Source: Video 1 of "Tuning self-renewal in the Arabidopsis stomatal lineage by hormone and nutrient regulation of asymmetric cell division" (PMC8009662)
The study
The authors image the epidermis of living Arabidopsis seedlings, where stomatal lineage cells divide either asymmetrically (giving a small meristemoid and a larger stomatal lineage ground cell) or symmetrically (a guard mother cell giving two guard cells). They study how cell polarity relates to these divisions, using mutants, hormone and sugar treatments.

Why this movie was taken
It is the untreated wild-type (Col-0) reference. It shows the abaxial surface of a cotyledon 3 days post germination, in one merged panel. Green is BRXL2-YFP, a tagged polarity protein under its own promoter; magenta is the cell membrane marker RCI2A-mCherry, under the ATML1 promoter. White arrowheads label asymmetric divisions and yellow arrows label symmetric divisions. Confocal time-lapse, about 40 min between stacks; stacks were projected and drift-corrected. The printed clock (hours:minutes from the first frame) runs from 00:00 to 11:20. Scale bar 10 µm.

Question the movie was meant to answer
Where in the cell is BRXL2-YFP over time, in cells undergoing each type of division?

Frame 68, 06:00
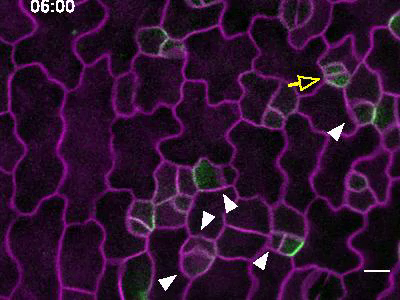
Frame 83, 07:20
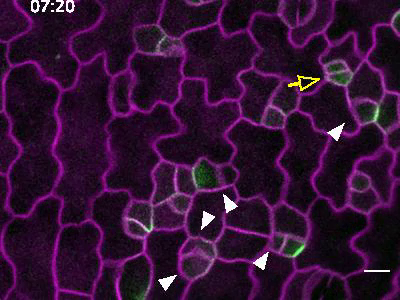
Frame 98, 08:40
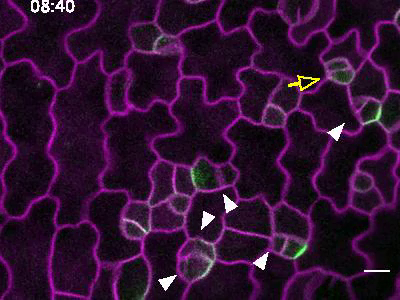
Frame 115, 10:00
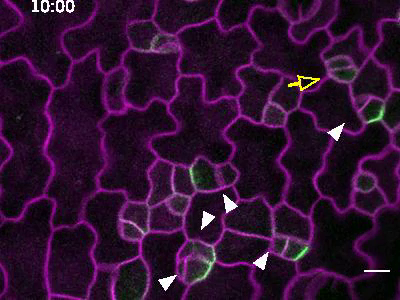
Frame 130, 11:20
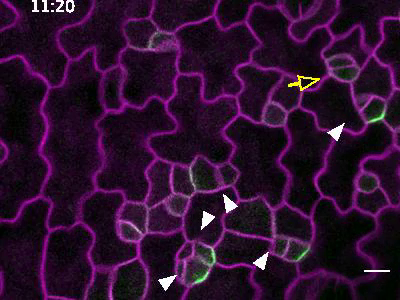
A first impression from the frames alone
Two small, BRXL2-poor daughters are born next to each other. Seen: the narrow daughter cut off by the lower cell and the small daughter cut off by the upper cell lie side by side at 10:40-11:20, both with little BRXL2. Established: asymmetric divisions are normally oriented to separate stomatal precursors, and contacting meristemoids are later corrected by fate loss or reoriented division. Inference: aligned polarity has here produced a spacing conflict in untreated wild type. One small cell may later lose meristemoid identity, or it may never have had it. This consequence is separate from the alignment itself.

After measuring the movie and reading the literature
Two small cells born touching each other
In one pair of neighbouring cells in an untreated Arabidopsis seed leaf, both cells divided unequally about two hours apart and their small daughters ended up sharing a short wall, but the movie ends before showing whether this causes any stomatal spacing error, and a similar arrangement is already pictured in the paper's supplement for treated seedlings.

Stomatal precursors normally divide so that the new small cell, the likely next meristemoid, does not touch another one. The first reader saw two small daughters born side by side in an untreated cotyledon. What could not be tested comes first: no fate reporter, no later time points and no z-stack, so no spacing error is shown.

The geometry is real, in one pair (2 of the 5 marked divisions). Two adjoining cells share a wall from the first time point. BRXL2 then gathers on the right-hand cortex of both, rising from 35-55 to 199 grey levels in the lower cell and from 52-76 to 181 in the upper, while the left stays below 80. Each divides on the side away from its arc. The lower wall appears at 08:40; the upper is faint at 10:00 and sharp from 10:40. Raw profiles have no sharp new wall at 08:00 and clear ones later. The small daughters measure 32 and 20 um2 against 49 and 84 um2, carry half or less of the large cells' edge BRXL2 ratio, and share about 2.7 um of wall at 10:40 and 11:20.

Some measurements weaken this. The upper division is only 1.5-fold unequal. The lower small cell's interior green is only modestly lower (31 against 45), and the arrowhead touches its edge. The contact at 10:00 was dropped for bad segmentation. Only one of three control divisions segmented cleanly; it showed the same direction (0.37 against 0.50). Each time point is repeated for seven or eight frames, and stacks are sum-projected.

Aligned arcs followed by touching daughters is seen. That alignment caused the contact, and that the mothers are sisters, is inferred. 'Two meristemoids in conflict' is untested.

The source paper marks both divisions as asymmetric, and the passages I searched do not mention the contact. Its Figure 6-figure supplement 1C pictures a close match in ACC-treated Col-0: two neighbours divide about three hours apart and their SPCH-positive daughters share the old wall. I saw no clear repeat in Video 2, but focus was poor and it was not segmented.

The nearest paper opened, PMC8512303, shows small-cell clusters arising when both daughters of an asymmetric division divide, that wild-type sisters do so less often than expected, and that misplaced small cells need not become stomata. What is left as new is one untreated pair with both arcs seen before division.

Verdict: one well-timed wild-type example of a known kind of event, worth following for 24-48 h with a SPCH or MUTE reporter.

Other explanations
Not mutually exclusive. (1) Two competing meristemoids, a true spacing conflict. For: small size, low BRXL2, contact. Against: no fate marker or follow-up; misplaced small cells need not become stomata (PMC8512303). About 12%, untestable here. (2) Projection artefact, walls not touching in depth. For: sum projection, oblique hazy midline wall, contact secure at only two time points. Against: sharp separate new walls meeting the old wall. About 10%. (3) The upper division is not truly asymmetric. For: 32 vs 49 um2 only. Against: arc only in the larger daughter, authors' white arrowhead. About 10%. (4) Repeated frames, drift or overlay create the walls: excluded for the walls by raw profiles, though the arrowhead tip may affect the lower small cell's values. (5) Imaging stress synchronising divisions: not testable.

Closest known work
Nearest, opened: PMC8512303: small-cell clusters form from excess divisions in both daughters of an ACD (traced mainly in basl); both sisters dividing is rarer than expected in Col-0; the authors suggest coordination may prevent precursors in contact. Same: both neighbours dividing yields adjoining small cells. Differs: no BRXL2 arcs and no wild-type pair at 40 min resolution in the passages read. PMC8009662 (source, opened): Fig 6-figure supplement 1C, ACC-treated, SPCH reporter. What is left as new: one untreated wild-type pair with same-side BRXL2 arcs seen before both divisions. Also opened by passage: PMC6109230 (weak proximodistal bias of BASL/BRXL2, spiral polarity switching in spacing), PMC3770691 (sugar immersion clusters stomata), PMC5358980 and PMC4066587 (EPF1-ERL1 and one-cell spacing), PMC10328556 (polarity domain limits division orientation). Not opened: classic wild-type accounts of contacting meristemoids later corrected (recalled knowledge); PMC3243354 was unavailable.

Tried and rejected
Treating 32 frames as independent evidence (about five real time points). The 10:00 contact measurement, dropped because the upper cell's outline leaked. The right-edge control division, mis-segmented and dropped. Video 2 as a formal negative: too out of focus and not segmented. Fig 1B as a wild-type repeat: cells meet only near a point and their history is unknown.

